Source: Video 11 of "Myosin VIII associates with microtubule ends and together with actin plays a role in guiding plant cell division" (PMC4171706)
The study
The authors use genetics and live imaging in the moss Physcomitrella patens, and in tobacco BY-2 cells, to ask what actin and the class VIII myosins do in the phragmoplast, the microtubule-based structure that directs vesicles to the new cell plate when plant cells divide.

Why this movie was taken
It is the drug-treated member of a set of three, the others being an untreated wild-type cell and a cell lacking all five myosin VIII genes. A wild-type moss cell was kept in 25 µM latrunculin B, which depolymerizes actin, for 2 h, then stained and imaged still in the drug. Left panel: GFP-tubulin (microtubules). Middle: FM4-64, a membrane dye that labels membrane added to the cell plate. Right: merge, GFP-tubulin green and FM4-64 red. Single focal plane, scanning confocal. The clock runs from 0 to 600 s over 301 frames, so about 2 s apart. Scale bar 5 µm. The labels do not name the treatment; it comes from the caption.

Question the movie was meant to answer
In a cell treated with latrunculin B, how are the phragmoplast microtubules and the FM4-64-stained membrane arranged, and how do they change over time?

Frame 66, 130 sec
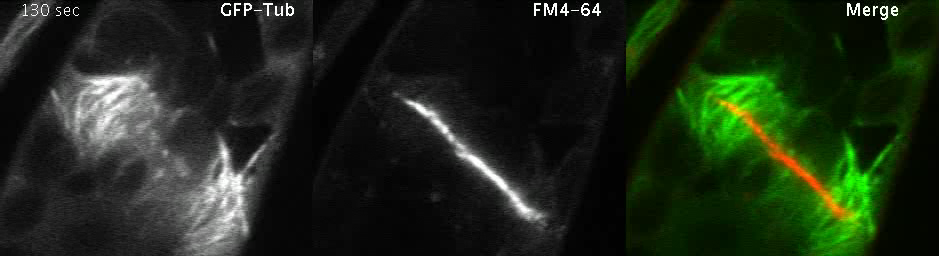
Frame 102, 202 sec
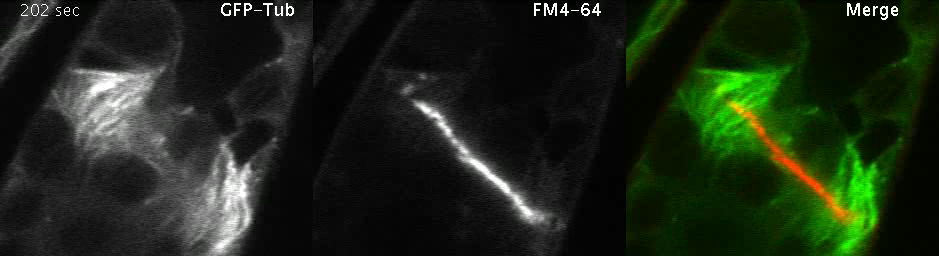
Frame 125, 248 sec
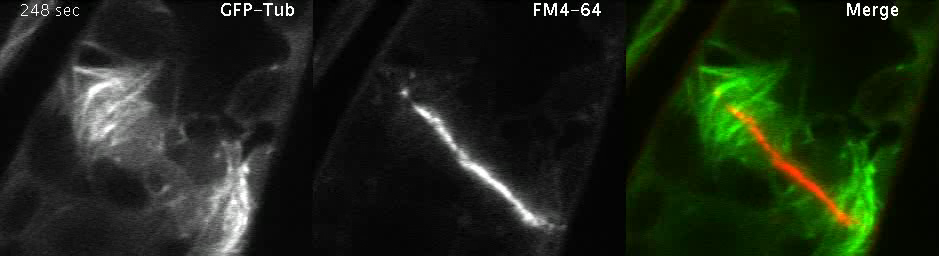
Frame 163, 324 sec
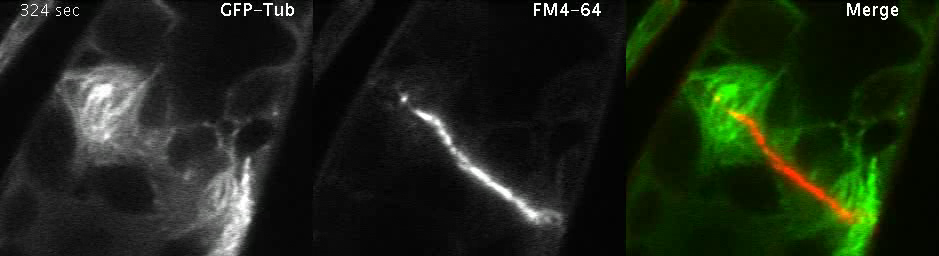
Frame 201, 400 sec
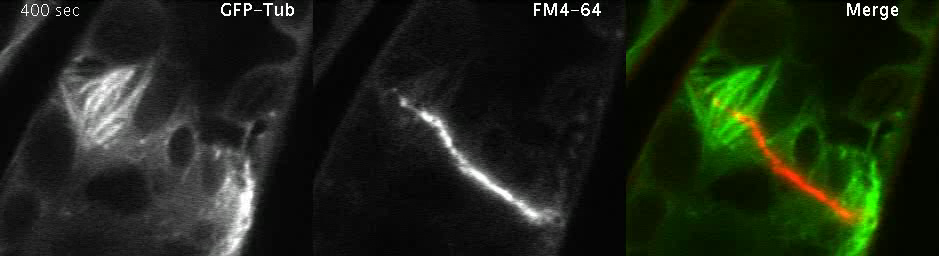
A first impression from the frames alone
The plate later bends at a pre-existing step in its membrane, like a hinge between two plate segments. Seen: from about 102 s the FM4-64 line has a small sideways step or spur where the thin beaded segment meets the thicker bright one. It is still there around 170-204 s while the plate is nearly straight. When the plate bows after about 250-274 s, the sharpest change of angle lies at about this same place and stays there to 600 s, with the bright segment remaining fairly straight. Inference: the plate may have been assembled from two sheets that fused slightly out of register, leaving a soft seam that yields under load. The notes treat the plate as uniformly flexible. Alternatives: a fold or tilt seen in a single plane, or the plate being shaped by the voids on either side of this point.

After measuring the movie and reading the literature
Drug-treated cell plate bends beside a doubled spot
In one moss cell treated to remove its actin, the new dividing wall has a spot where its membrane looks doubled, and later the wall bends most near that spot, but the movie cannot show whether the spot is a weak seam, a fold, or only where the surrounding cell contents let the wall bend.

The tests that would decide this finding cannot be run here: there is no z-stack, no plate assembly and no second drug-treated cell with the membrane dye. The test that could be run, hinge against smooth bow with the step masked, came out between the two. What follows rests on one step in one plate of one cell.

A dividing plant cell builds its new wall, the cell plate, from fused membrane patches. The first reader saw a small step in such a plate, in a cell without actin, and proposed that the plate later bent there as at a weak seam.

Seen: the step is real. Inside the plate only one site persistently shows two membrane ridges, about 0.5 µm apart, from about frame 51 on. It moves with the membrane as the plate slides about 2 µm while the left wall region stays still. From frame 61 the strongest broad bend lies within about 0.5 µm of it, growing from 6 to about 20 degrees, while the right segment stays straight.

Against the reader: the region was already bent by 16 degrees at the start, flattened to 7 degrees, then bent again. Early on, the main bend was at a different break. The second limb becomes clear only at frames 49-61, when the whole brightness pattern shifts as if the optical slice had changed. A hinge fits the later change better than a smooth curve for most baselines, but this advantage disappears when the step itself is masked, and not with equal masks elsewhere. A void poor in microtubules lies close to the step throughout, so step and surroundings cannot be separated.

Untested: cause, load and stiffness. I lean toward a flexible plate bowed by its surroundings, with a local fold or overlap adding a corner (about 45%). A true weak seam remains possible (about 25%).

In 0 of 2 other movies did the doubled site recur. The untreated plate flattens without one. The myosin VIII null plate has lasting bends without one, so a bend does not need a step.

The paper reports non-uniform membrane in 70% of treated cells; Figure 7C shows the growing angle unremarked. The nearest known result is the briefly discontinuous plate of actin-disrupted tobacco cells. What is left as new is one bend beside one doubled spot.

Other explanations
A. True seam or hinge, two sheets joined out of register (about 25%). FOR: only persistent doubled site, moves with the membrane, within 0.5 µm of the largest later bend; actin-disrupted tobacco plates start discontinuous and fill in. AGAINST: joining was not seen; the dim gap near material 72 did not bend more later (change -7 to +1 deg at 62-74, against +16 to +20 at 86-94), though it filled in over frames 45-60 so may be no fair test; masked fit shows no clear preference; n = 1.
B. Step is a product of deformation, crumpling or delamination (about 13%). FOR: clear doubling at frames 49-61, close to the lowest bend and the start of rebending. AGAINST: faint limb at frame 3; spacing stays 6-6.5 px while the bend triples.
C. Pure z effect, one tilted sheet cut at changing heights (about 14%). FOR: single plane; pattern change at frames 45-60. AGAINST: after frame 70 the pattern is stable (0.93-0.99) while the bend doubles.
D. Clamping by the remaining microtubule bundle (about 3%, could act with the first). AGAINST: its inner edge lies about 2-7 µm from the step in later frames.

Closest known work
Nearest: PMC2490694 (opened by passages; Higaki 2008, tobacco BY-2): actin disruption with bistheonellide A makes the emerging plate discontinuous for 1-2 min, then blank areas fill in. Same: actin loss and a patchy plate. Left as new: a persistent doubled spot in a moss plate with the later bend beside it, in one cell. PMC7987345 (opened by passages; moss sabre mutant): ER along the new plate buckles centrally while edges stay fixed; different cause and marker, no pre-existing seam. PMC8825336 (opened by passages): model in which maturation needs a late spreading force; without callose, stubs. PMC12058911 (opened by passages): restates that actin inhibitors malform early plates. PMC4171706 (source, opened): non-uniform FM4-64 only. Other hits: search result only.

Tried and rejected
Stage drift (left wall region fixed). Bend maximum wandering independently: at the frames printed from 61 on it stays near the step, but before that it is about 12 px away toward the dim gap. Narrow-window curvature alone rejected because the ridge trace jumps at the doubled site; repeated with gaps and masks. The parabola also beat the hinge unmasked for some shorter intervals (e.g. 0.956 v 0.944 for frames 51-75 to 141-165). Masking was checked with control masks and synthetic data because masking alone might hide a hinge; it did not do so elsewhere, but the result falls between models. Detrended void-bend correlation 0.40-0.44 below the plate, 0.11-0.12 above, no significance test. Loose doubled-ridge detector on Video 10 gave 81% of frames, from cytoplasmic membranes and a poor midline; 20-27% with no persistent site at a relative threshold. One script stopped part-way, rerun corrected.

